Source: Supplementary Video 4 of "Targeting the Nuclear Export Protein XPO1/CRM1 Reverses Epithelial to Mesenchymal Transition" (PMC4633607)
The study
The authors work with human mammary epithelial cells transduced with the transcription factor snail (HMLE-snail), which drives epithelial-to-mesenchymal transition. They test what blocking the nuclear export protein XPO1/CRM1 does to these cells, using synthetic inhibitors (selinexor, KPT-185), an inactive analogue (KPT-301) and the natural-product inhibitor leptomycin B (LMB).

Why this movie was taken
It is one of four live recordings of HMLE-snail cells, in DMSO (control), selinexor, KPT-185 or LMB. This one is LMB at 500 nM, the reference XPO1 inhibitor. Cells were plated in a 100 mm dish overnight, washed with PBS, then filmed during 3 h of incubation with the drug on an EVOS FL microscope at a stated 40x magnification. Single greyscale panel that looks like transmitted light; no fluorescent marker is mentioned. 19 frames; the frame interval is not stated, and the first and last frames show no clock or scale bar.

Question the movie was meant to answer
Does the shape of snail-expressing cells change during the first 3 h in LMB, and if so, how?

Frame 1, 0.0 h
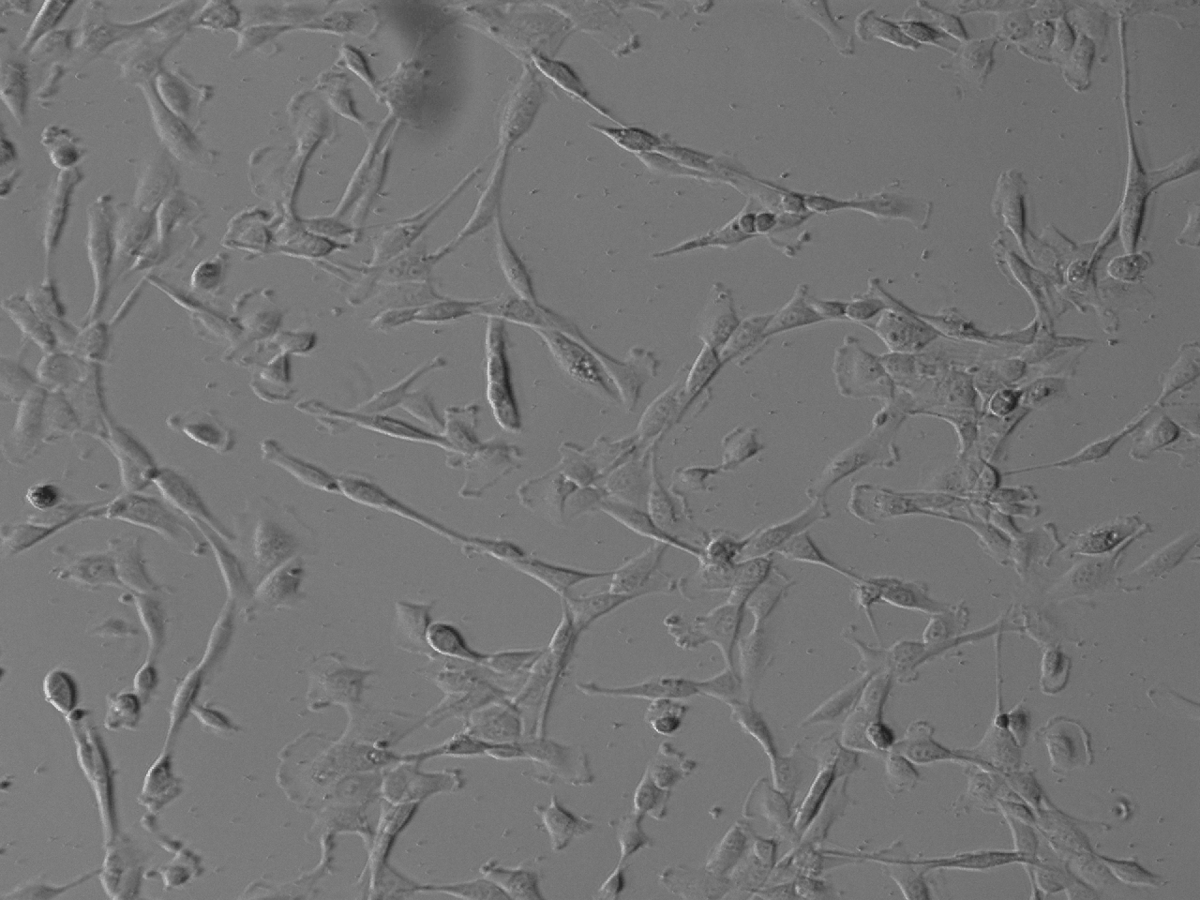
These human mammary epithelial cells are in a mesenchymal state imposed by snail, a transcription factor known to repress E-cadherin and other junction genes. Without strong epithelial junctions, such cells usually give up cobblestone packing for front-rear polarity, with actin pushing a lamella forward while actomyosin and microtubules sustain a long body and tail. The frame fits this: most cells are spindles with drawn-out processes, many end in ruffled, fan-shaped lamellae, and wide bare dish lies between them. They are not fully solitary, since they touch end to end in branching chains, and a few flatter clusters remain, so some adhesion probably persists. A few compact, rounded cells could be dividing, dying or loosely attached; one frame cannot say which.

The experiment targets XPO1, which carries proteins bearing a nuclear export signal out through the nuclear pore. LMB is known to bind covalently to a cysteine in XPO1's cargo groove, trapping cargoes in the nucleus within minutes to hours. Shape could then change through altered transcription or through mislocalised regulators of adhesion and cytoskeleton. Transmitted light shows neither snail nor cargo, so shape is the only readout. At this starting point, the cells are spread, polarised and mostly well attached, with no evident drug effect.

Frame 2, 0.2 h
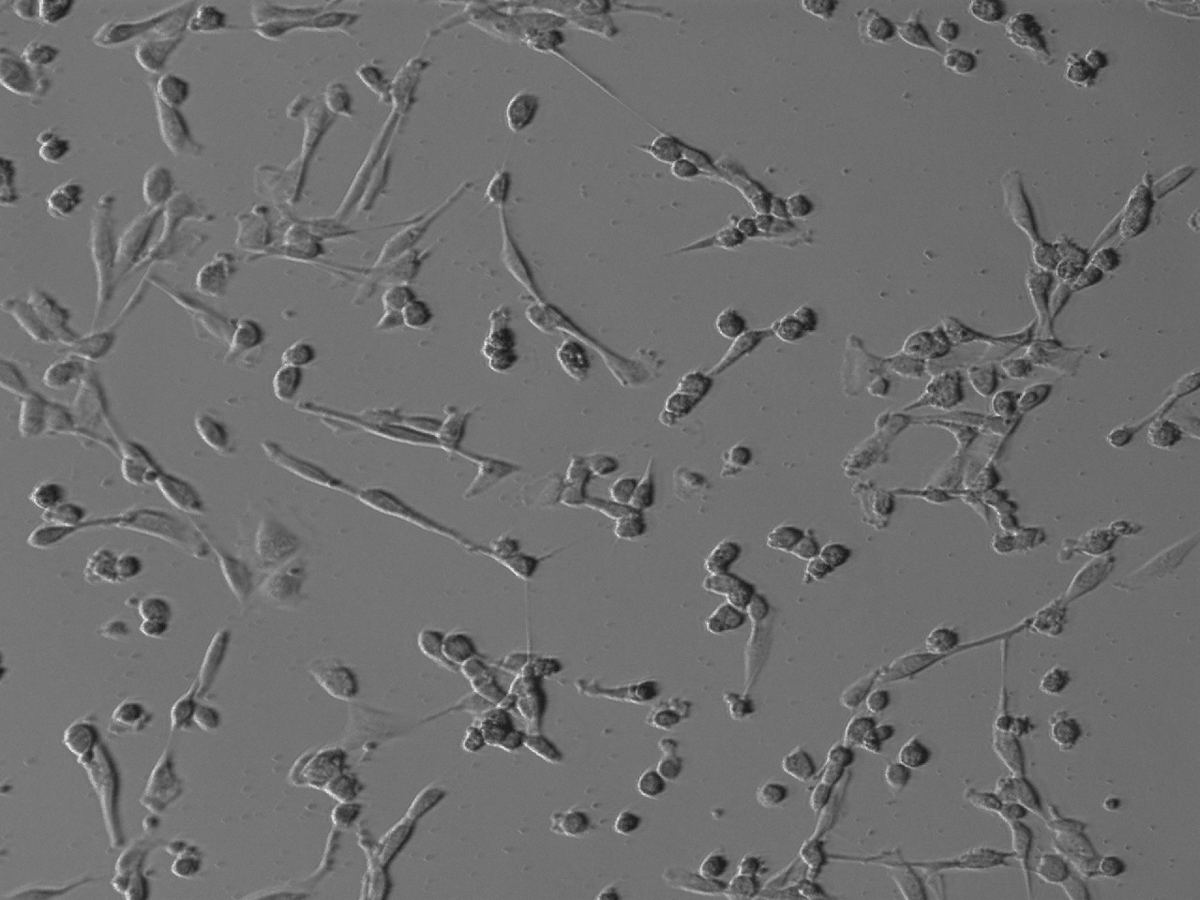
Many of these cells have let go of the dish and pulled themselves in. Spindles and fan-shaped lamellae have shortened into compact, refractile bodies, so dense bodies now fill about twice as much of the field, and the branching chains have broken into short strings and knots of rounded cells. Thin taut threads still span some of the gaps, which fits retraction fibres left as bodies withdraw from anchored tips. This suggests actomyosin tension overcoming weakened integrin adhesions, though neither is visible here. Neighbours often stay stuck together as they round, so cell-cell contacts outlast much of the grip on the dish. The response is uneven: several long spindles, especially on the left, keep their shape.

Cells in the matching DMSO recording, washed with PBS in the same way, keep their spindles and network over their first interval, whereas cells in selinexor and KPT-185 also round up. That favours a drug response over washing, though these are single fields and LMB may have had a different solvent. If the interval really is about ten minutes, a transcriptional reversal of snail's programme is an unlikely cause. Mislocalised signalling proteins could act faster, but one cargo, RanGAP1, takes hours to shift in LMB (PMC4624696), and these inhibitors are thiol-reactive and may have other targets (PMC7221118). Rounding alone does not show death.

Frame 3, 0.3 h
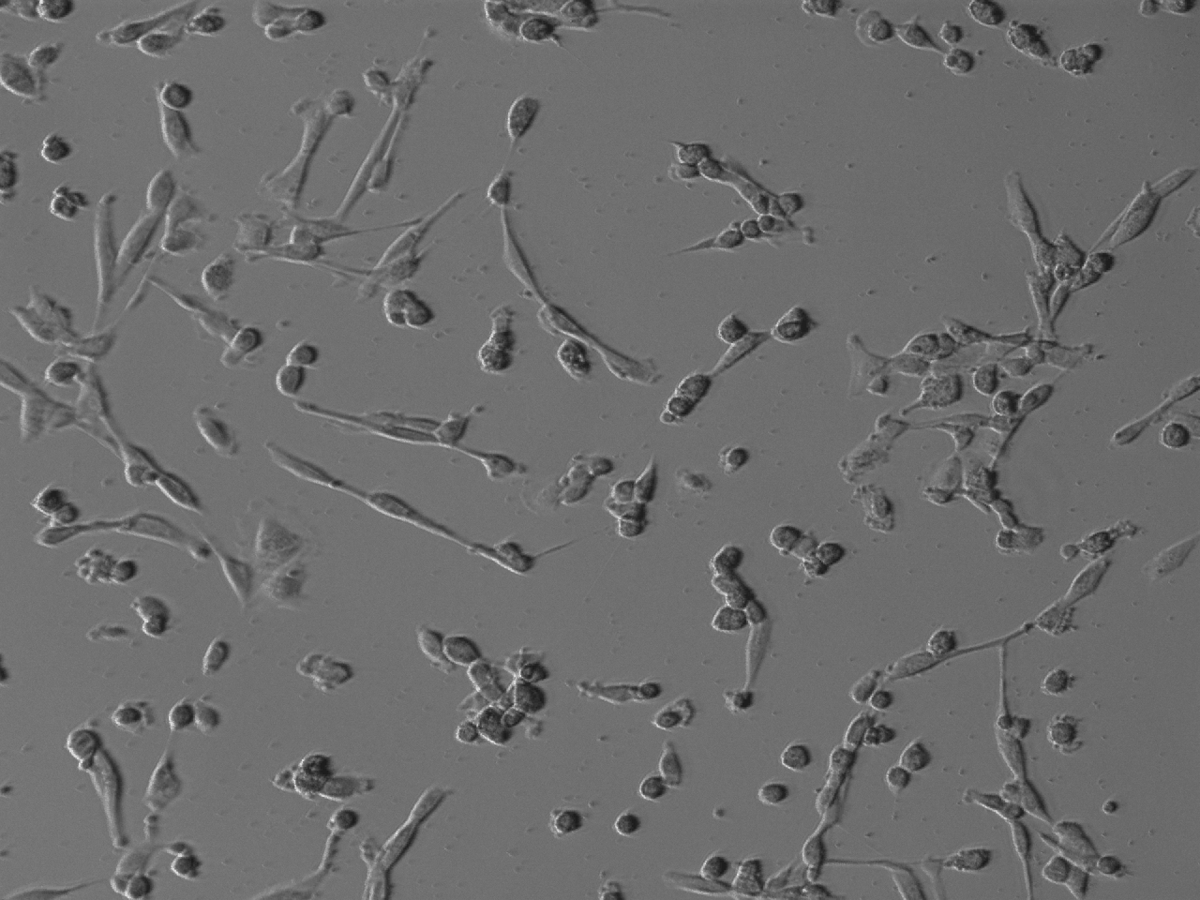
The cells are still contracting, but the losses now fall mainly on the bridges that held separate groups together. The long thread between the central spindle chain and the knot below it is gone, as is the one reaching down from the top group. The thin, spread sheet linking that knot to its lower-left neighbours has also withdrawn, leaving a lone lumpy cell and a tighter clump. The knot itself has compacted, and a nearby branched group has split in two. Some of the threads I called retraction fibres therefore look more like cell-to-cell tethers, which probably yielded under tension or detached at one end.

Contacts between cell bodies mostly survive, so this looks like pulling into islands rather than general scattering. That need not mean restored epithelial junctions: cells losing their grip on the dish can simply be drawn together. Many spindles barely changed, so the early burst has probably slowed. Lumpy margins on some compact cells could be blebs or ruffles.

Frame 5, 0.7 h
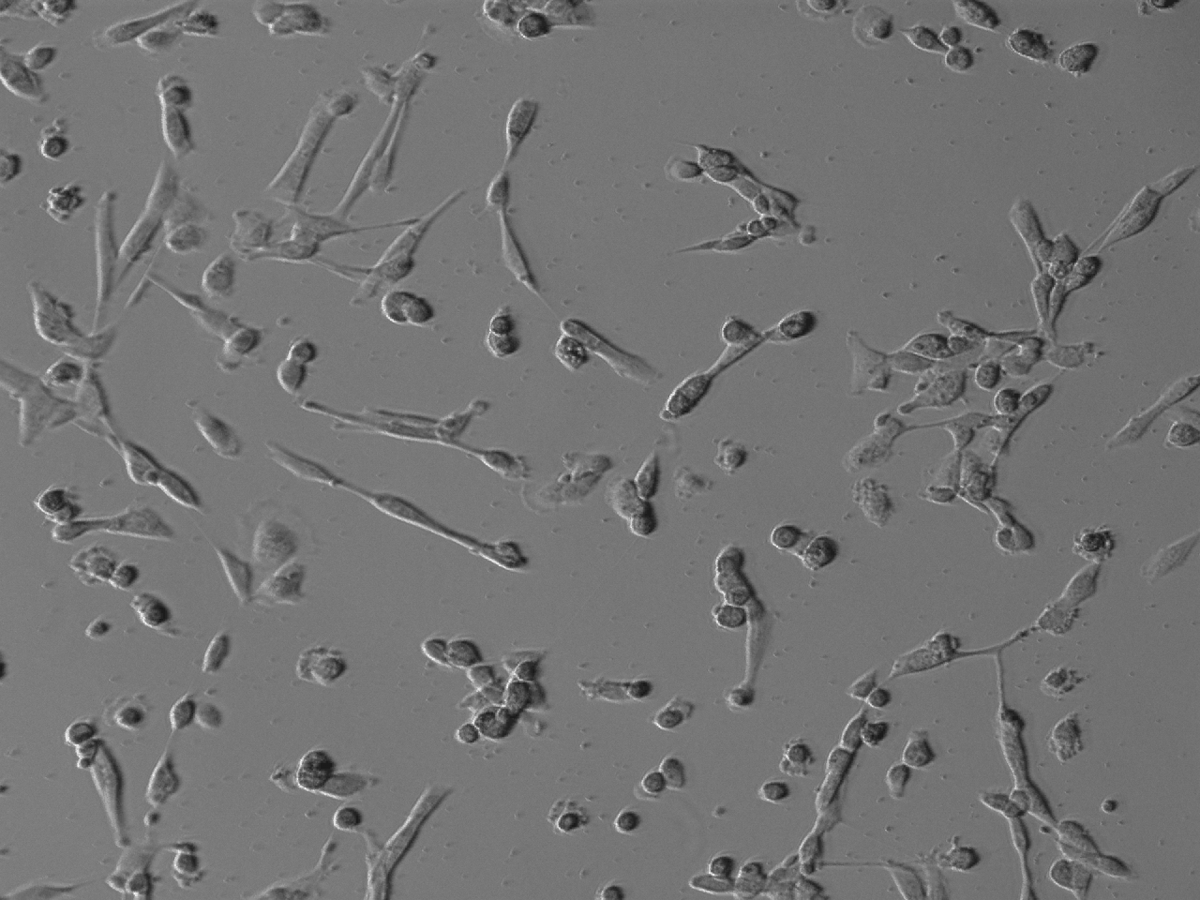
Two opposite things are now happening: the long cells keep losing their reach, while some compact cells push out membrane again. In the central chain, the junction between two spindles has thinned to a single fine tether; the upper cell keeps a tapered tail and the lower one has drawn back to a blunt end, but the tether still bridges them. A nearby spindle reeled in its fine terminal process over the interval, and a lower-left chain broke, so tension still exceeds adhesion at these weak links.

Elsewhere, a cell near the centre has spread a broad, thin fan, several formerly rounded cells have frilled or flattened margins, and a lumpy doublet has smoothed into an elongated body. This favours ruffles over blebs for at least some of the lumpy edges noted earlier, and shows that those cells can still protrude. Part of the initial rounding was therefore reversible, although a few strongly lobed cells may still be blebbing. Recovery from the wash alone explains this poorly, because DMSO-treated cells washed alike did not round up at the start; cells adapting after an early shock from the drug or its solvent is a possible alternative. The new spreading is mostly broad rather than spindle-like.

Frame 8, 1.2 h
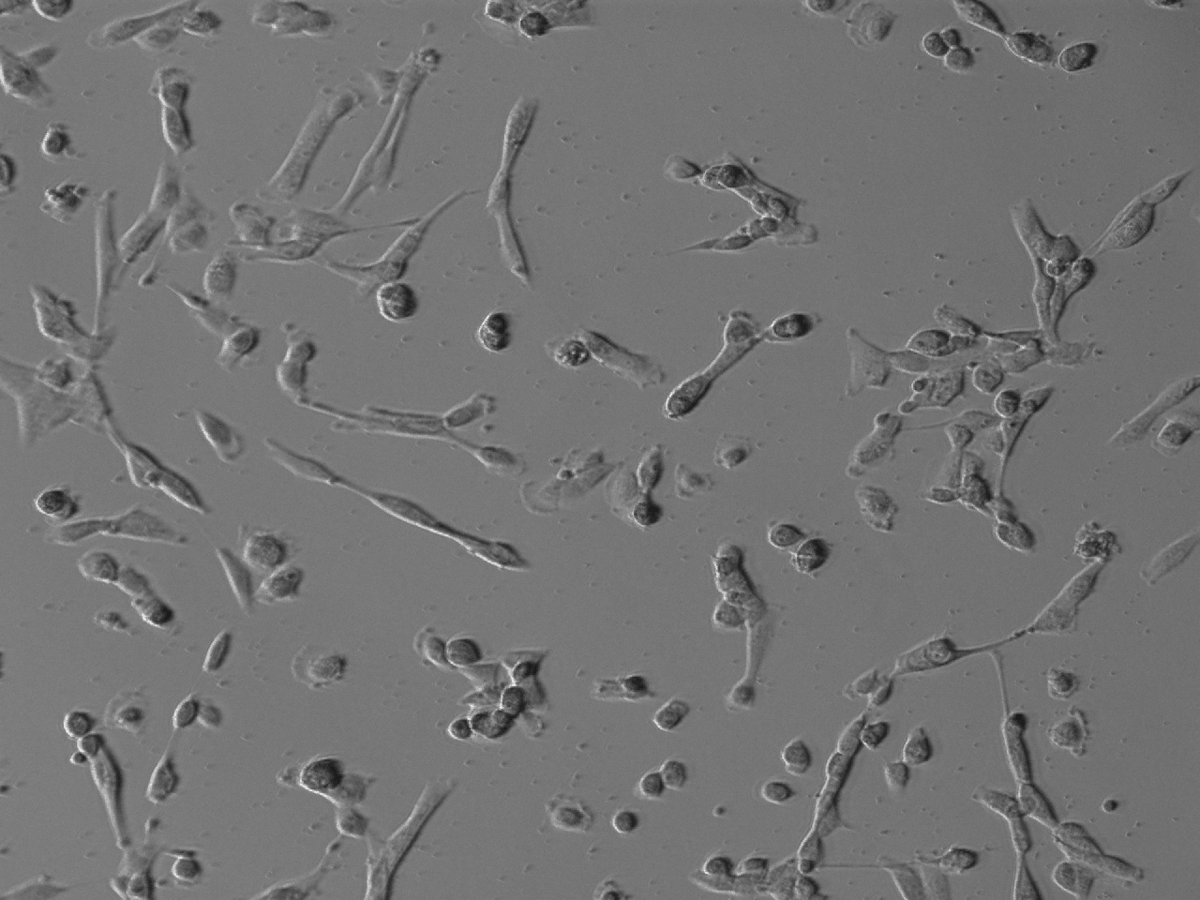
The balance is shifting from withdrawal toward renewed spreading and cell-cell contact. Several frilled, compact cells along the lower part of the field have smoothed or flattened, and the thin necks in the upper central spindle pair have filled out into broader processes. This suggests stronger dish adhesion, with ruffles settling into stable edges.

Neighbours are also joining: the lower-left lumpy cells now form a short string, and a rounded pair has lengthened to meet the spindle below it. Two other pairs have drawn together until their outlines nearly merge, which could reflect junction strengthening or cortical tension; cadherin is not visible here.

Recovery is not universal. One left-hand cell has pulled its broad skirt in to a round body, and the tether at the central junction let go by 1.0 h, leaving at most a faint strand. Many spindles persist, so there is no wholesale return to epithelial form. The area that cells cover has stayed almost level since 0.5 h, so gains in some cells are offset by losses in others. The re-spreading could be adaptation to the drug or recovery from a transient shock, and this movie does not tell them apart.

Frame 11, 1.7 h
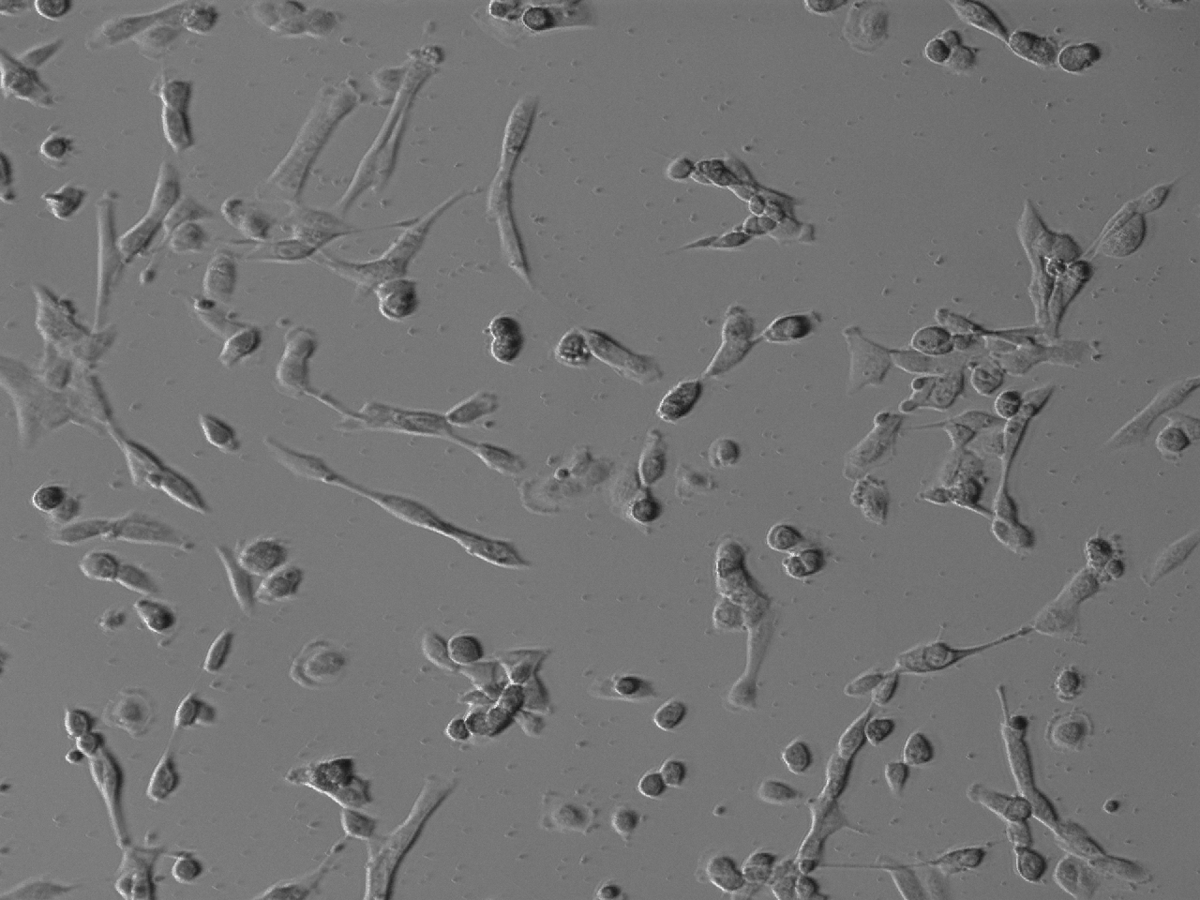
Spreading and retraction now run side by side, with different cells doing each. Several compact cells are flattening: the dark rounded cell in the lower-left chain has become angular, and some isolated cells have spread a thin skirt all around the body. Such unpolarised spreading suggests actin protrusion and new adhesion without a chosen front. The rough, lobed cell at the tip of the right-hand chain has gathered its surface into a few larger, smoother lobes, so its surface activity was at least partly reversible.

Tension still breaks weak links. The long process hanging from that chain let go of it at about 1.5 h and by 1.7 h had drawn back to a stub roughly half as long, and one end of a central elongated doublet rounded up, leaving only a narrow neck. The lower-left short string has also split, so that earlier joining was transient. One of the central pairs that had closed into a single outline is notched again. That fits two apposed cells pulling apart more simply than a new division, although lobing of one cell cannot be excluded.

Most long spindles and clusters barely moved, which argues against a uniform shape switch so far.

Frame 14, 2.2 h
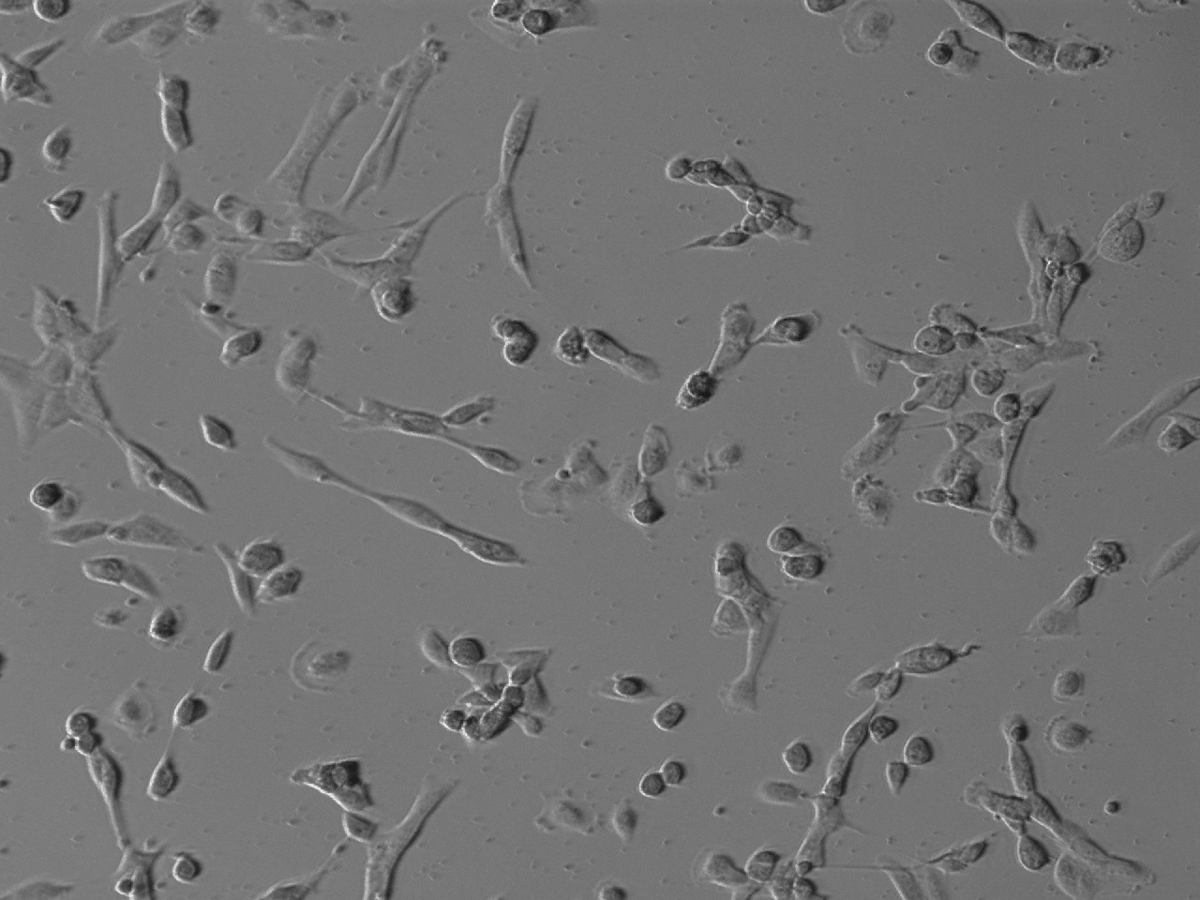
Tension is still cutting the long links while rounded cells go on re-spreading. The clearest loss is in the lower-right chain: the taut process joining a spindle to its fan-shaped neighbour held for most of the interval, then gave way near its far end and recoiled into a short, kinked stub. That late, fast release fits stored actomyosin tension. The bare process of the spindle below withdrew sooner, leaving a blunt end.

The cell at the tip of the broken chain is rough and lobed again, so the smoothing I noted was transient; this looks like cycling surface activity, blebbing or ruffling, rather than recovery.

Meanwhile a small round cell near the centre flattened and reached its neighbour, and a rounded group at upper right spread a thin skirt. These cells can evidently still protrude and adhere, mostly without a spindle axis. Many spindles and clusters are nearly unchanged, so the population remains mixed. Whether this slow re-spreading reflects LMB itself or recovery from the early collapse cannot be told here, since the DMSO-treated cells never collapsed and so offer no matching case.

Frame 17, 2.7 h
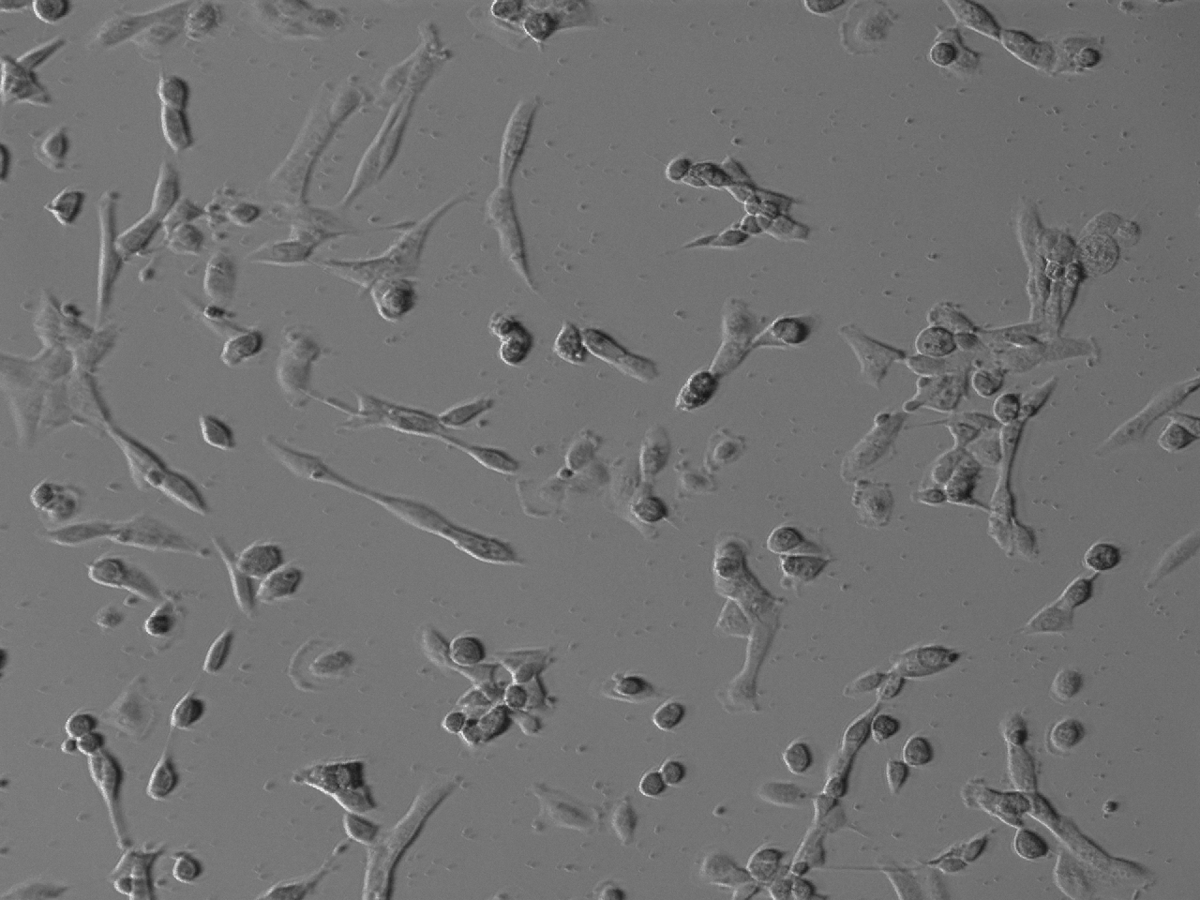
The cells keep remodelling locally, and some re-spread cells are now gaining corners. Near the lower edge, flattened cells have drawn out pointed ends, and the lower member of a rounded pair has pushed out an angular sheet. That suggests broad protrusions settling onto a few anchored points, so the new spreading is not always unpolarised.

At upper right, a large granular cell has rounded up fully and, with its smaller partner, been drawn more than half its own diameter along its tether until it touched the cluster. The partner shortened and curled in behind as the group's outer end came free, so failing outer adhesion with tension in the tether explains the move better than crawling. The contact alone does not show an epithelial junction.

The lobed chain-tip cell stayed rough at first, then became smooth and round by 2.5 h, supporting reversible cortical activity. The recoiled stub nearby was mostly reeled in. Against the spreading, a skirted cell at lower right contracted and a left-hand pair became lobed. Most long spindles persist, so the mesenchymal shape has not been generally reversed.

